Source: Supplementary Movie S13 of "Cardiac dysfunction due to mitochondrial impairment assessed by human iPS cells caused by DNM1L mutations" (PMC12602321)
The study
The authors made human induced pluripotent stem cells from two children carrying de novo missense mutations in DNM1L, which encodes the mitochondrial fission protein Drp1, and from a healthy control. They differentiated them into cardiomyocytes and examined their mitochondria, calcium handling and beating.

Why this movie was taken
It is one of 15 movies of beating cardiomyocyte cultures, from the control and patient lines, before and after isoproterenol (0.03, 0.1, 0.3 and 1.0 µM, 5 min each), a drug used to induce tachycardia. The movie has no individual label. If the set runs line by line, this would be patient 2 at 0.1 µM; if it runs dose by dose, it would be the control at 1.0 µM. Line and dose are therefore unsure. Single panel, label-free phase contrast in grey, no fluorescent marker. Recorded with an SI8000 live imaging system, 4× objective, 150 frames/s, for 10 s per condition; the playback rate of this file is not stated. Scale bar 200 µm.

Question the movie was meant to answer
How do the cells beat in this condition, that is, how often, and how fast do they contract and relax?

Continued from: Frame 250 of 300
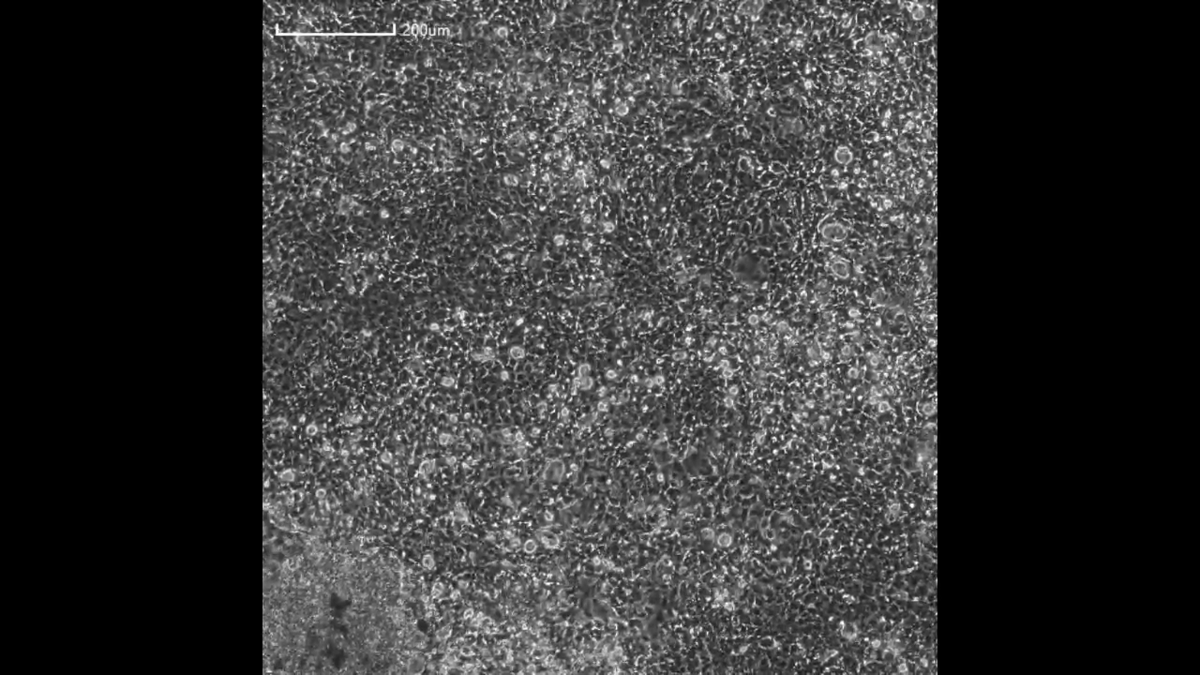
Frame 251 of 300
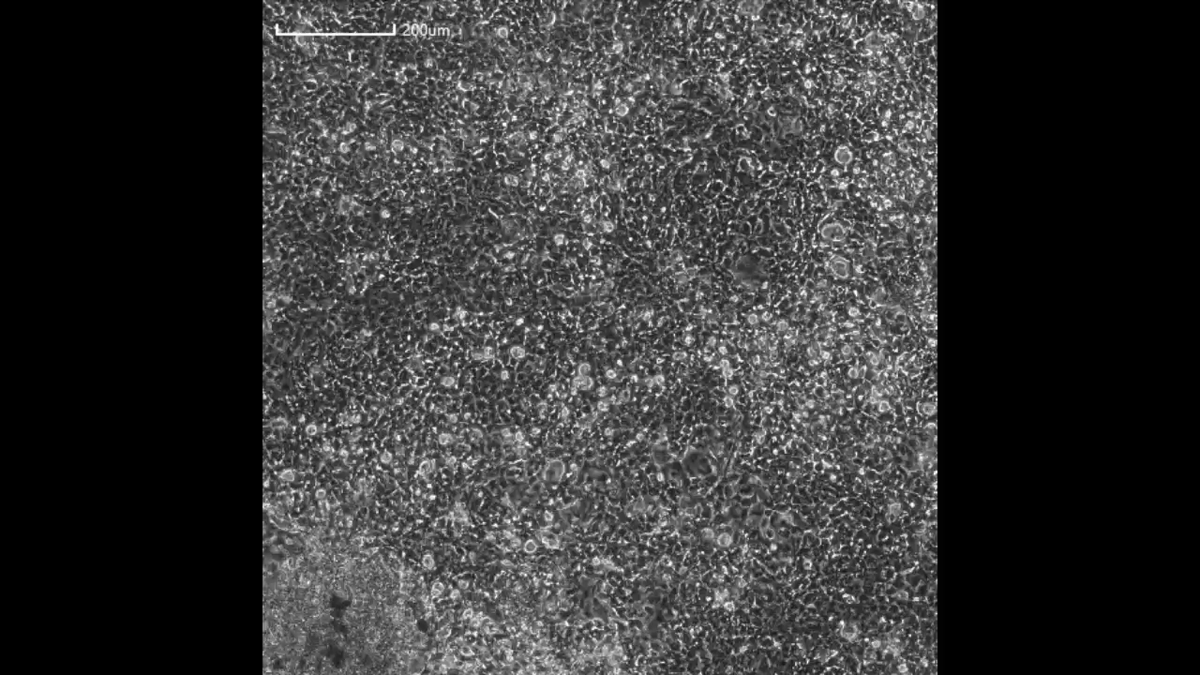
The sheet is in the late part of a beat, just as relaxation gets under way. Its cells are displaced by about 0.7 µm on average from their resting places, in the same pattern that accompanies the turn into relaxation in earlier beats. Tension is therefore probably falling in some regions while others still pull.

The sudden sharpening of cell borders throughout the muscle is a separate matter and not physiological. It happens everywhere in one frame and corresponds to no extra displacement, so it is the video refreshing its picture. A contraction would have moved neighbours in an ordered way, and the real motion in this frame is only the small step expected at this point of the beat.

Because the refreshed picture shows the same displaced pattern as the blurrier frames before it, the micrometre-scale motion is a genuine property of the tissue and not a product of smoothing.

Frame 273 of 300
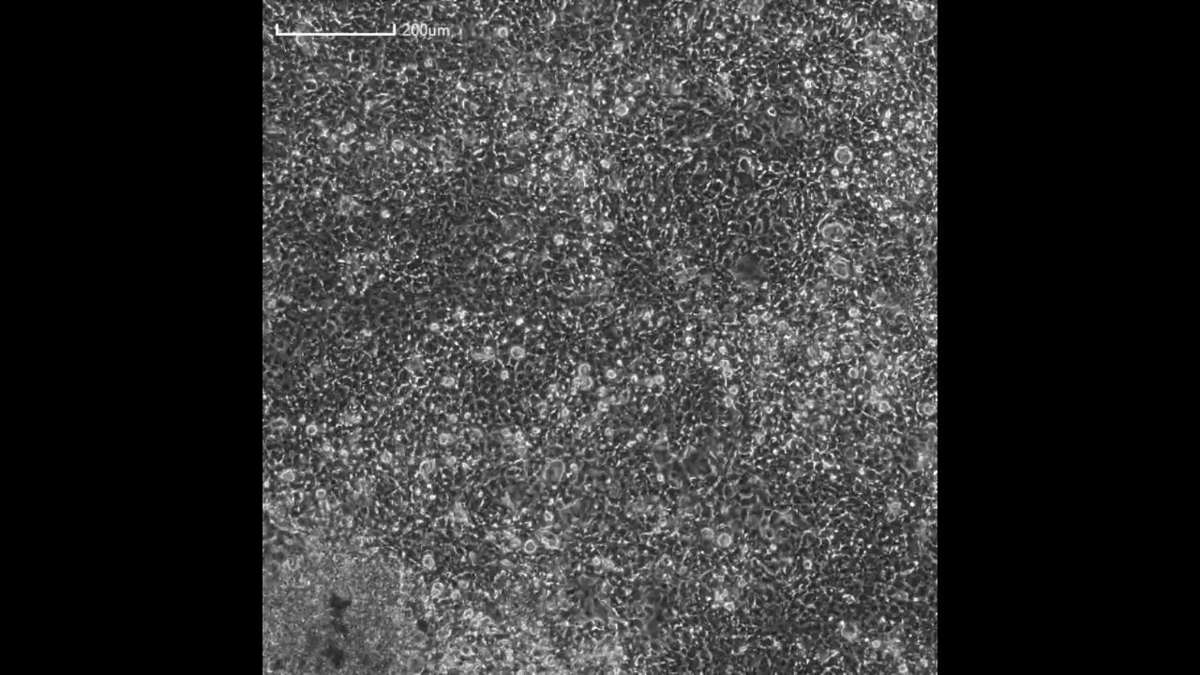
The sheet relaxes from its beat over frames 252–255, rests, and contracts again at frame 267. At frame 273 it is at the turn into relaxation. The start again comes 22 frames after the previous one, so the rate holds at about 82 beats per minute at 30 frames per second.

Relaxation after the picture refresh can be followed with finer detail. Most of the recoil takes three frames, about 100 ms, and a small remainder fades over the next few. Contraction is faster, with most of the displacement reached within a single frame. This asymmetry is expected, since calcium release is abrupt while its removal by pumps and exchangers takes longer.

The flat cells whose outlines soften are carried along with their neighbours, and part of the softening is picture detail being lost again. Average displacement, about 0.7 µm, matches earlier beats, so contraction is not weakening.

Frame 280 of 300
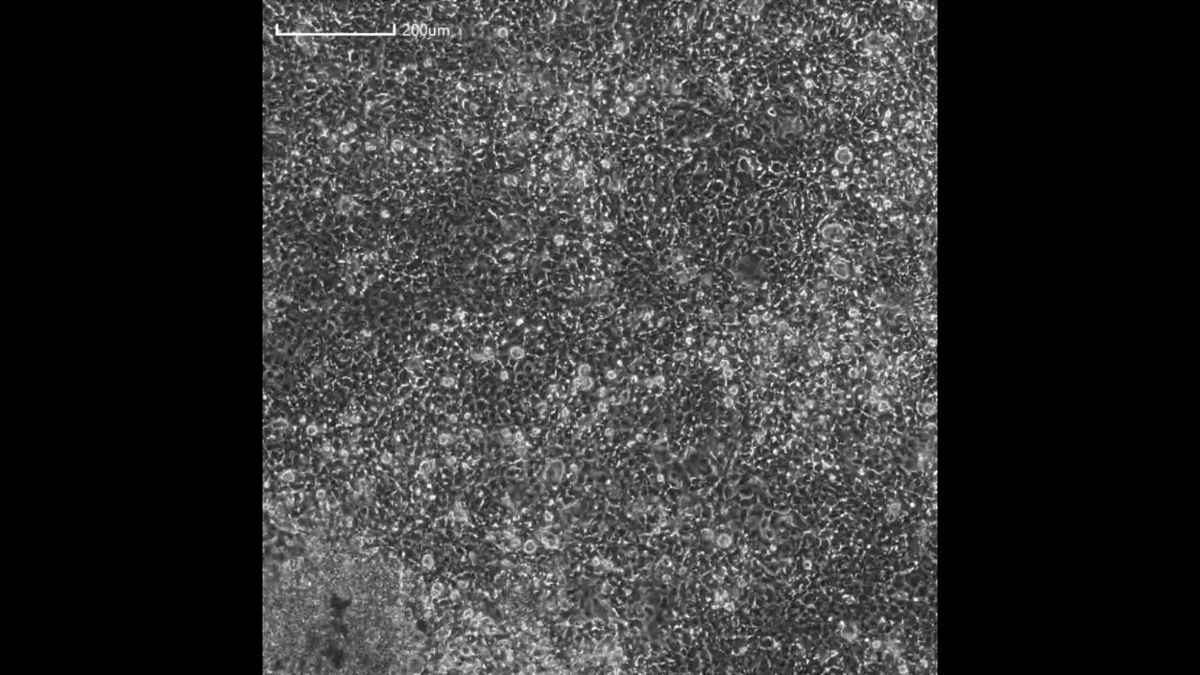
The sheet relaxes from the beat that began at frame 267 and settles into diastole. Average displacement halves between frames 274 and 275 and is back at the resting level by about frame 279, so these seven frames capture a recoil and then stillness. As calcium falls and crossbridges detach, the tension between neighbours disappears and borders return to their resting places.

The fast part of the recoil takes about three frames, or 100 ms at 30 frames per second, followed by a tail of a tenth of a micrometre or less. Relaxation is thus complete with time to spare before the next expected beat. Delayed calcium removal, which an energy shortage could cause by slowing SERCA, is not severe enough to leave the tissue tense through diastole.

That does not exclude milder slowing. At this frame spacing, differences of a few tens of milliseconds would be hard to resolve, and displacement is only an indirect guide to calcium.

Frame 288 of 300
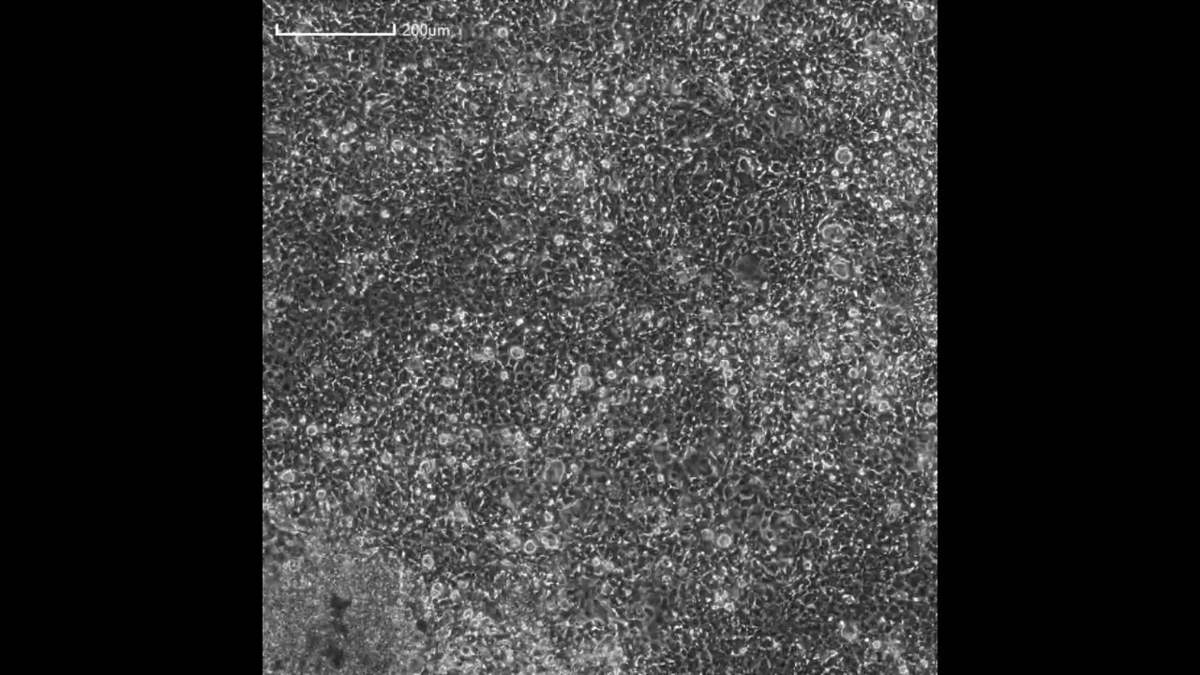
The sheet is in diastole for nearly all of this interval. Cell borders and the round bodies keep their resting positions from frame 281 to 287, with no shared movement. Calcium is presumably low, crossbridges are mostly detached, and the leading pacemaker cells are depolarising toward threshold.

At frame 288 a first slight shift appears in parts of the sheet, about 0.1 µm above the resting level on average. It comes 21 frames after the previous contraction began, just when a rhythm of one beat every 22 frames predicts the next. It is therefore probably the foot of a new contraction, caught before most of the tissue has shortened.

The diastolic pause itself lasts about 0.3–0.4 s at 30 frames per second, of which this stretch is the second half. It is as still as earlier pauses, so resting tension is not visibly creeping upward as the beats accumulate.

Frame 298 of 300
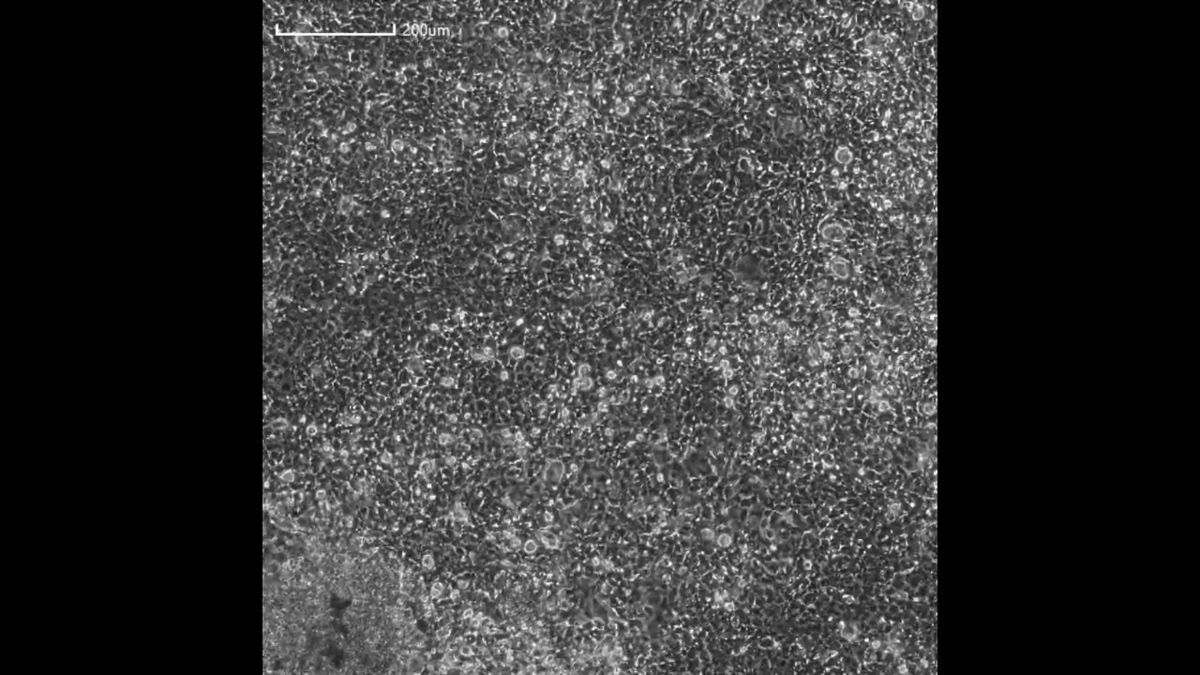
The sheet makes its fourteenth beat and the recording ends as it relaxes. The cells shorten at frame 289, displaced by about 0.8 µm on average, remain so until about frame 296, and are nearly back to rest at frame 298. This beat starts 22 frames after the previous one and 286 frames after the first, exactly thirteen cycles.

At 30 frames per second that is a steady 82 beats per minute, with about 270 ms of shortening in each 0.73 s cycle. Contraction takes one or two frames and the main recoil about three. Such regularity over ten seconds suggests a single stable pacemaker source and reliable conduction through the sheet.

The last beat resembles the first in size and pattern, and the muscle remains attached and relaxes fully, so neither fatigue nor contracture develops. What weakens or restrains the twitch, including any part played by Drp1, cannot be told from motion alone.

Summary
The cardiomyocyte sheet beats steadily: 14 contractions, one every 22 frames, starting at frame 3 and ending with one that starts at frame 289. At each beat almost every region of the 1.1 mm field starts to move within about the same frame, so the tissue is electrically coupled and beats as a whole. The action potential, calcium release and calcium removal behind each beat are inferred; only the mechanical result is seen.

Each twitch is small, about 0.8 µm on average and up to about 2 µm locally. Cells shift abruptly, remain displaced for about 8 frames, then recoil over three or four frames and rest for about 10–12. The displacement turns during the beat: most regions first go one way and then pass their resting position to the other side, so parts of the sheet seem to contract and relax out of step and pull on one another. Every beat follows nearly the same path, without fatigue, contracture or detachment.

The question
The rate is answered. If 300 frames span the 10 s recording, the cells beat every 0.73 s, about 82 per minute; keeping every recorded frame would imply an implausible 410. Shortening lasts about 270 ms.

Speed is answered approximately. Mean displacement speed is about 23 µm/s during contraction and 13 µm/s during relaxation, the former probably underestimated because the rise takes only one or two frames. In Movie S1, presumably the untreated control, a different sheet moves about 3.5 µm on average at 49 beats per minute, with mean speeds near 35 and 33 µm/s and no reversal of direction. The present twitch is thus smaller and slower, in line with the authors' statement that patient cells contract and relax less well, but this compares single sheets under different drug conditions.

The condition can be inferred. Movies S11 to S15 show the same patch of the same culture, which fits a line-by-line order, so this is probably patient 2 at 0.1 µM isoproterenol. Across that set the rate is about 21 per minute (irregular), 50, 82, 71 and 80. If the order is the dose order, the cells respond strongly to the drug and level off by 0.1 µM. Time in the dish rises with dose, so the two cannot be separated. Nothing here shows how Drp1 contributes.

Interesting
1. Reversal of displacement within each beat. In most moving regions the late displacement opposes the early one, here and to varying degrees in the rest of this culture's set, including its probable untreated recording, but hardly at all in the control. The drug is therefore unlikely to be its main cause. Uneven contraction or relaxation between neighbours is the likeliest reason; in another iPSC-derived sheet, contraction followed excitation at varying intervals and relaxation began in one region [PMC7511828]. Whether it stems from the mutation or from this one sheet is open. Calcium imaging with motion tracking in several sheets of each line would tell.

2. Very even rhythm. Intervals stay at 22 frames, whereas the probable untreated recording of this culture has uneven gaps of about 1.8–3.4 s. β-adrenergic drive probably quickens and steadies one dominant pacemaker region. Confidence in the regularity is high, in its cause moderate. The wave crosses faster than a frame, so locating its origin needs optical mapping.

3. The smooth patch beats with the sheet. Its outer part shifts about 1.6 µm each way in time with the muscle, and its deeper part much less. It is mechanically joined to the sheet, but could be contracting or dragged. Staining for troponin T and vimentin would separate these.

4. The second beat (about frames 25–34) looks faint but is on time and has the usual pattern. Beats near the same frames are also faint in some other movies of the set, so compression is the likely cause, not a weaker twitch.

